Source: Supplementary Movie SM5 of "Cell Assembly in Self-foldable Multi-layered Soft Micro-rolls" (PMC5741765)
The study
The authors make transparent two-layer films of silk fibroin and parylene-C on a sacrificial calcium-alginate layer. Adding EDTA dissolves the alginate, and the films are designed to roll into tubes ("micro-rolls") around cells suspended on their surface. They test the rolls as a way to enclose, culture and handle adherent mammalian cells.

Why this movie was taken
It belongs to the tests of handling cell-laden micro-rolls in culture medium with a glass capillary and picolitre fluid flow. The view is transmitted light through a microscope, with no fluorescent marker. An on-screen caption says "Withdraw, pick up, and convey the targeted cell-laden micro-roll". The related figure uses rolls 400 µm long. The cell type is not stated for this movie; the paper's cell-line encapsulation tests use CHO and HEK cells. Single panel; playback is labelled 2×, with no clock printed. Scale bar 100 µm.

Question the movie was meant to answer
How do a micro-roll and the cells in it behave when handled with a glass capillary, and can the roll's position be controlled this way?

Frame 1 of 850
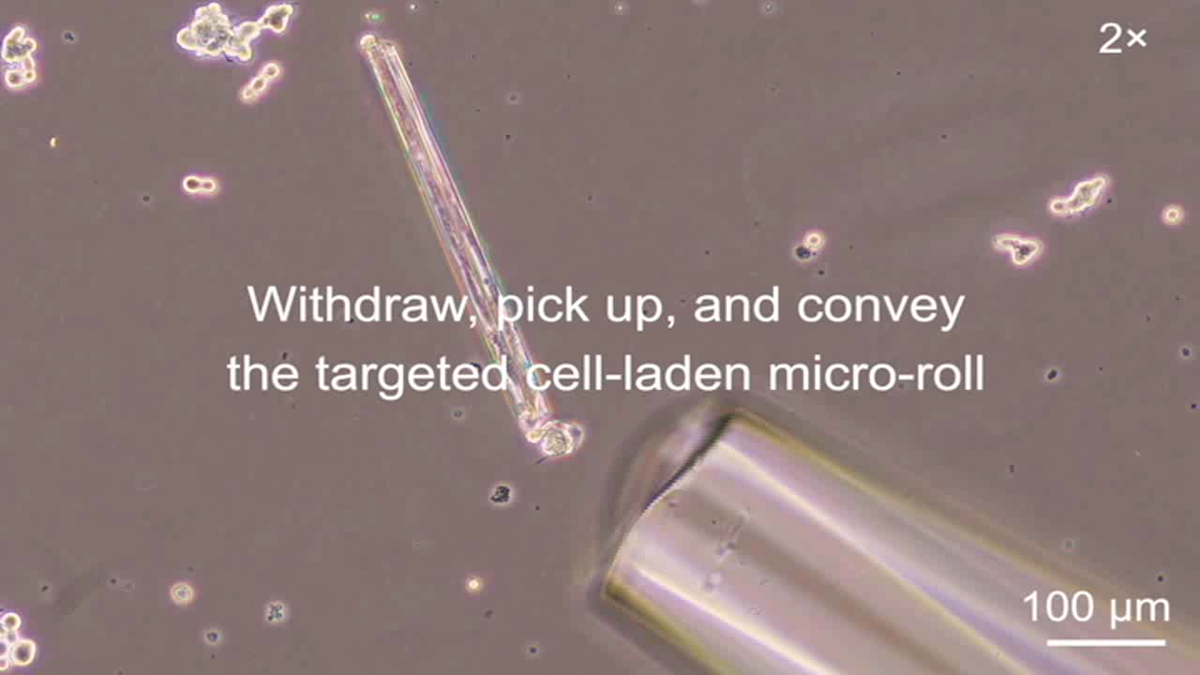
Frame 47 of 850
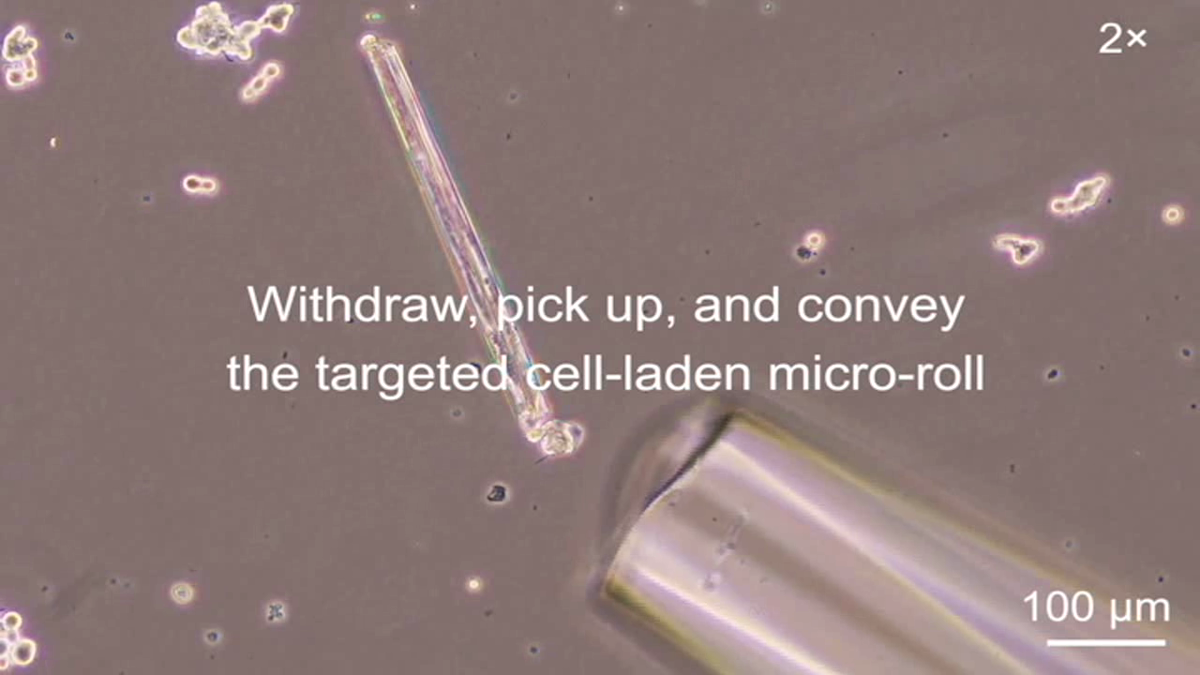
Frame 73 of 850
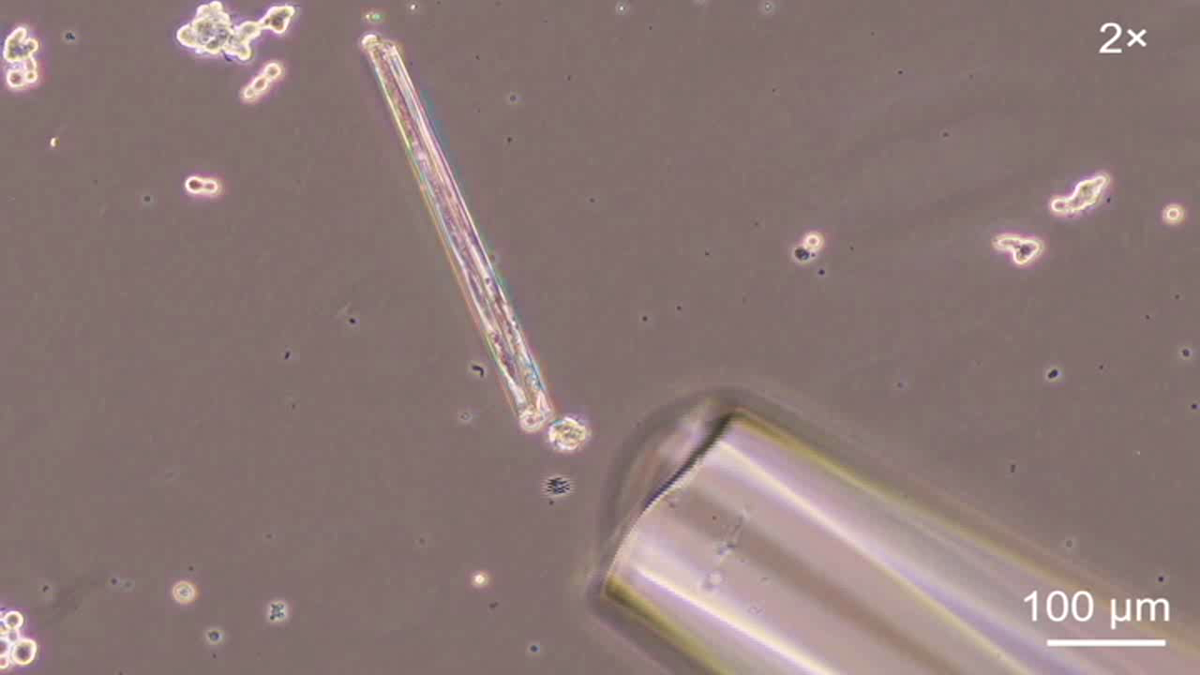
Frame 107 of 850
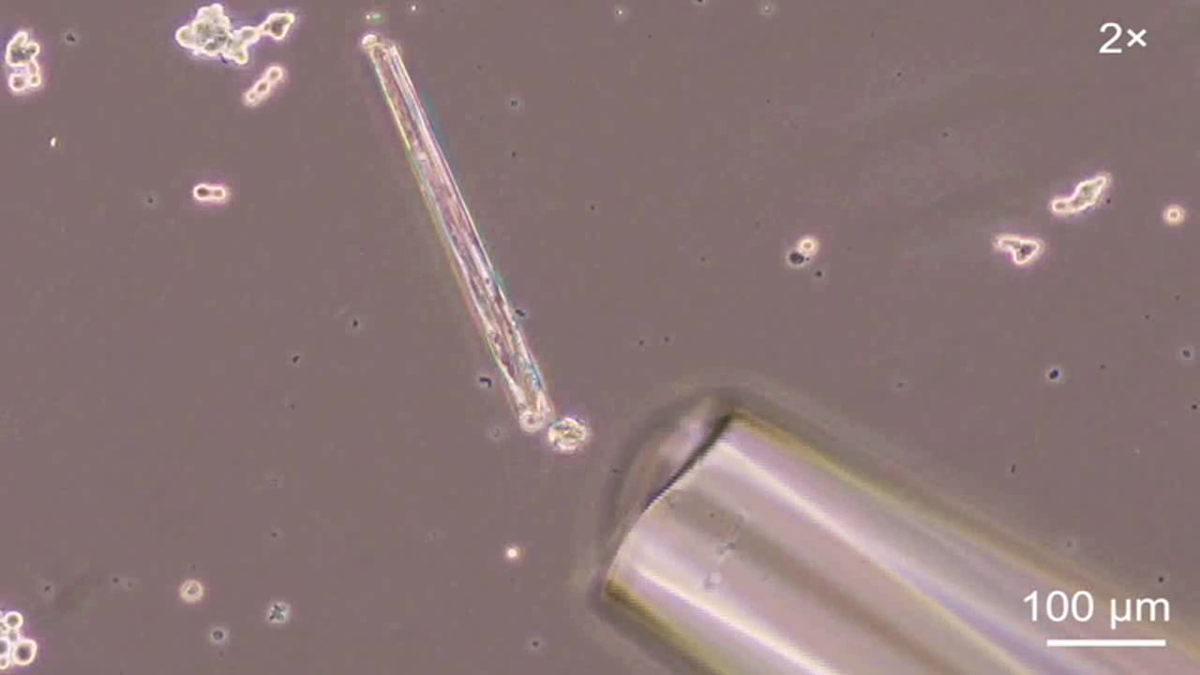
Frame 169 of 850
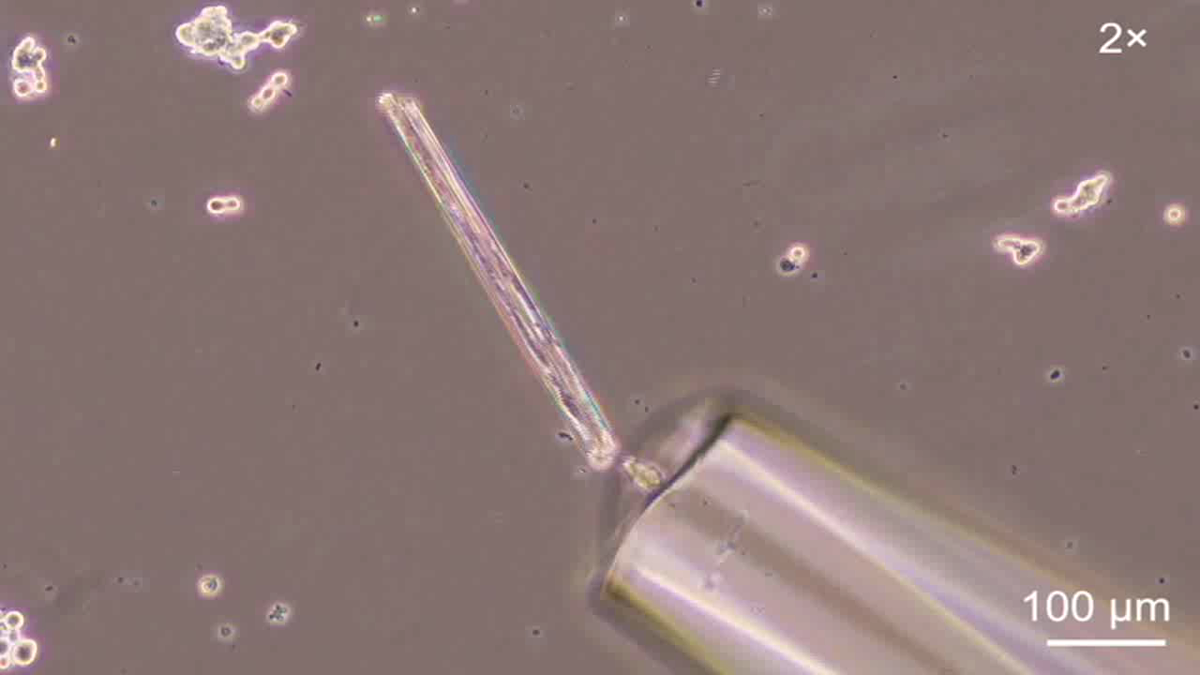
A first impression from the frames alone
Similar length, but the delivered roll is wider and clearer than the captured one. Seen: the captured roll is a narrow, streaked, granular tube about 30 µm wide. The delivered tube has a similar length, but is about 40 µm wide, with two crisp walls and long clear stretches. Inference: a rolled film held only by its own curvature could loosen under suction, glass contact or jetting, and cells could be lost with it. That would make width a readout of handling stress. The roll is out of sight across a scene dissolve, so a different roll, a different viewing side or focus could also explain the change.

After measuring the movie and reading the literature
Wider delivered tube is probably a different tube
The one tube released in the second half of the movie looks about one and a half times as wide as the one tube sucked up in the first half, but the paper's own figures suggest that the movie joins two separate transfers, so the difference is not evidence of handling damage.

The study wraps cells in self-rolled silk-parylene films and moves the rolls with a glass capillary. The first reader saw a thin, streaked roll being sucked up and a broader, clearer roll at rest later, and asked whether suction and jetting loosen the film and lose cells.

What could not be tested comes first. No roll is marked, the footage is cut, and no other opened movie shows handling (0 of 5). This is one captured roll against one delivered roll, and cells were not counted.

The width difference is there. The captured roll reads 31-32 µm across its outer edges and 25-27 µm between wall peaks; the delivered roll reads 45-51 and 43 µm. The numbers are soft: another threshold gave 35-39 µm for the captured roll, and a control roll drifted from 40.5 to 47 µm with illumination, focus and neighbours. The gap is larger than that drift. Lengths match as displayed, but differ after correction for a likely vertical squash. Some of the clearer look may be optical.

The handling explanation is not supported, because the two rolls are probably different objects (about 80%, inferred). The movie dissolves between fields at frames 313-323, and the capillary appears at a new screen position. Supplementary Fig. S7 begins with the first scene and continues into a field of single cells, where the released roll is still narrow and streaked, with cells at both ends. Main Fig. 3g pairs the second scene with a withdrawal from another field. Against this, the captions present one sequence, the capillary tip looks the same in both scenes, and the figure panels are stills that could also mix transfers.

If it is the same roll, other readings remain. The central roll, never aspirated, changed its projected wall spacing by about 10 µm while moving, though that change was smaller and in the opposite direction. Handling could have loosened the film: rolls are lifted into air, and a related paper reports that capillary forces flatten some microrolls on drying (PMC11843539). The flared end is already visible before ejection, so jetting did not make it; earlier suction is not excluded. I put loosening at about 5%.

The paper states that conveyed rolls kept their shape and cells; I found no before/after widths in what I read. The practical lesson is narrow: the two halves of this movie should not be read as before and after for one roll.

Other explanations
A. Same roll, other side or pressed flat (about 10%). For: the central roll, never aspirated, changed its lower-half wall spacing from 35 µm (389, 425) to 25 µm (551) and 29 µm (721) while moving, n = 1 roll. Against: that 10 µm change is smaller than the 16-18 µm gap and is a narrowing, and cell streaks may have been read as walls.
B. Same roll, loosened by handling, with or without cell loss (about 5%). For: such films are held by curvature; Fig. S7d says rolls are picked up in the atmosphere, and a related microroll paper reports that capillary forces can flatten rolls on drying (PMC11843539). Against: the open, flared end is already present before ejection (frames 485-551), which excludes only jetting as its cause, not earlier suction; no unrolling or cell release is seen; in Fig. S7, 1 of 1 illustrated transfer ends with a narrow, cell-laden roll.
C. Focus or illumination alone (about 5%). For: scenes differ in both; the control roll drifted from 40.5 to 47 µm. Against: the shift is smaller than the gap, and the delivered reading is stable at 43 µm over 721-849.
D. Vertical display squash: works the wrong way, since it narrows a near-horizontal roll.

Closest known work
PMC5741765 (source, passages read): same rolls and handling; states that shape and cells are kept, with no before/after width found. PMC11843539 (opened by keyword): related strain-rolled parylene microrolls; they typically stay rolled after drying, but in some cases, especially at large radius, capillary forces flatten them. Same: loss of the rolled shape under external force. Differs: drying on a substrate, not aspiration and ejection; no capillary handling in the passages returned. Nothing is left as new here: the width difference cannot be assigned to one roll. Searches found no study of roll width before and after aspiration (limited to open papers).

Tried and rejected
First width routine read the captured roll at 35-39 µm and failed on the delivered roll; replaced by two others. Threshold widths where cells or other rolls touch (upper central roll, left roll) are not trusted. Width inside the glass before release: unusable, because of refraction and blur. Roll-to-roll variation as an explanation: SM3 about 43-64 µm (4 rolls) and SM1 about 60-80 µm (4 rolls), read by eye; these rolls are wider than either roll here and may come from other film thicknesses, so they show only that neighbours can differ by 1.3-1.5 fold. Figure widths are by eye.

